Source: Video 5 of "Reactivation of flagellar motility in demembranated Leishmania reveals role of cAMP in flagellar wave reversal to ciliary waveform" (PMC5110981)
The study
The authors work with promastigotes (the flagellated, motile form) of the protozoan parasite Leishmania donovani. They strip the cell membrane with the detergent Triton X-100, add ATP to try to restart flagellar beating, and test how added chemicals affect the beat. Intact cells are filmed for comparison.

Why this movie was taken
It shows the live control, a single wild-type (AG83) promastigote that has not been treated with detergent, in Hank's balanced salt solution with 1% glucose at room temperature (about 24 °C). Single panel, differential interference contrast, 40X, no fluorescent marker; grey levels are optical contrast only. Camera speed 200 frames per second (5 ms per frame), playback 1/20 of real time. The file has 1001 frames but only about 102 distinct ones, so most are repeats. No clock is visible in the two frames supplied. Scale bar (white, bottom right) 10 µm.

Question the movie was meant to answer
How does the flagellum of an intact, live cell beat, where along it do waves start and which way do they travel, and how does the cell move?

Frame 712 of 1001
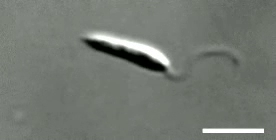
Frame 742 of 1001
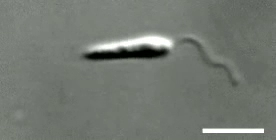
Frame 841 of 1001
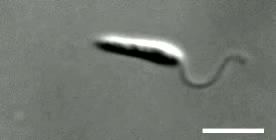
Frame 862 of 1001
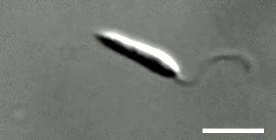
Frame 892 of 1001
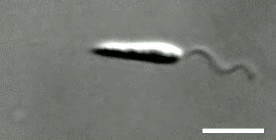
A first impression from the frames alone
New bends sometimes start inside an existing bend, so the flagellar tip is not the only start site. Frames: a broad bend flattens, and a counter-bend then appears within it while the tip keeps the old curvature. The counter-bend deepens and travels to the base as a full wave (163 to 211, 368 to 397, 742 to 793, 892 to 934). Between these events, smooth bends start at the very tip (562 to 691). One live, intact axoneme therefore alternates between tip initiation and internal initiation within half a second. Inference: the switch in dynein activity can begin locally within the distal axoneme, or the long bend buckles under its own sliding load. Established knowledge: tip-to-base waves are usually described as starting at or near the tip, so bend splitting is a less expected mode.

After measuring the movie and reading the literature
Some flagellar bends start behind the tip
In one live Leishmania cell most swimming waves start at the tip of the flagellum, but three clear and one weak bend out of about 20 appeared several micrometres behind the tip, inside an existing bend, which the authors already mention in the caption of this movie.

Three things could not be tested: whether the flagellum twists out of the focal plane, what causes the internal starts, and whether other live cells do the same. One further test came out against an idea in my first draft, given below.

The Leishmania flagellum normally beats from tip to base. The first reader saw some bends appear inside an existing bend. That is correct for this cell, and the authors already say so.

The file holds about 101 images 5 ms apart, with no splice. I traced the flagellum and plotted curvature against distance from the visible tip. In most beats the reversed curvature is seen first at the tip. Three episodes differ: frames 341-371, 721-751 and 871-891. A broad bend flattens about 4-6 um behind the tip, and within 5-10 ms a counter-bend of -0.18 to -0.24 rad/um lies between two stretches of the old sign. It grows to about -0.4 and runs to the base. The images show it by eye. A fourth, frames 141-191, has the opposite sign, begins as a tip-start bend that is then split, and stays weak. This makes 3 clear internal starts in about 19 bends, or 4 in about 20, in one cell.

A missed weak start at the tip is the main rival, because the traced tip wanders by 1-3 um; in the three clear episodes the tip keeps the old curvature. Twisting is possible, since the Leishmania beat plane can change (PMC6737910), but the dips become ordinary large bends.

I tested whether a tip that misses its turn explains these starts. Eight bends reached 10 um or more in one sign; three were followed by an internal start and five by a tip start, and the weak episode followed a 5.8 um bend. A long bend preceded every clear event but does not predict one. Local dynein switching and buckling both remain open.

Video 6, one reactivated cell, gave no reliable internal start in about 20-26 half-bends, with some mistraced frames. Video 8 could not be measured. No difference between live and reactivated cells is claimed.

The supplementary legend of this movie states: 'Few waves initiate at points other than the tip'. Figure 2, Fig. S2 and Table S1 do not give start sites. The nearest other paper opened reports mid-flagellum starts in tumbling T. brucei, travelling the other way. What is left is a count, a site and the splitting form in one cell. Interest is low.

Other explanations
1) A weak tip start missed because the tip re-bent quickly or the traced tip falls short (about 10%). For: tip uncertainty of 1-3 um; A begins at the tip. Against: in B, C and D the tip keeps the old curvature before and during the dip, by trace and, for D, enlarged by eye.
2) Projection of a twisted flagellum (about 5%), not testable in one focal plane. For: PMC6737910 finds the Leishmania beat plane can change over a beat; parts of the flagellum fade in these frames. Against: the dip becomes an ordinary large bend that reaches the base.
3) Compression, repeats or splice (<2%). Against: regular frame steps and smooth growth over several distinct images.
4) Cause: buckling of a long bend under load, or local dynein switching. Not separable here. Five of 8 long bends did not split, which counts against length alone being sufficient.

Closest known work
Nearest: PMC5110981 (source, opened): states that few waves in this movie start away from the tip. Left as new: only the count (3-4 of about 20), the site (about 4-7 um) and the form (splitting of an existing bend) in one cell.
PMC6737910 (opened, passages): tumbling T. brucei waves start mid-flagellum and run to the tip; forward swimming waves start at the tip. Same: a start within the flagellum. Differs: species and direction. Also shows that the Leishmania beat plane can change.
PMC7595685 (opened, passages): L. mexicana tip-to-base waves 'initiate near the flagellum tip', and can stall and reverse during beat switching.
PMC12637542 (opened, passages): dynein mutants, tangent-angle kymographs; describes initiation at tip or base; internal starts not found in passages read.
PMC11971395 (opened, passages): distal outer arms needed for efficient distal initiation.
PMC10063217 (opened, passages): sperm model with reversal set by critical curvature; compatible theory, not a test.

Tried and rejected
Against my reading: the 'missed tip turn' idea failed as a predictor (3 of 8 long bends; A after a 5.8 um bend). In the longest non-event bend (frame 291, 13.0 um) the sign at the tip is unclear, so its class is uncertain.
Automatic internal-start detector: found A, B and C, missed D through a tip error, and gave one likely false hit at 390 ms in the main movie; its only Video 6 hit, at 30 ms, lies among mistraced frames and is not counted.
Tracing: the first two tracers failed in several frames; the later ones still mistrace 161, and small lobes next to the tip (for example frames 591, 881, 921) are treated as tip noise.
A live-versus-reactivated difference is not claimed: one cell each. Video 8: nothing recognised by eye, not evidence of absence.

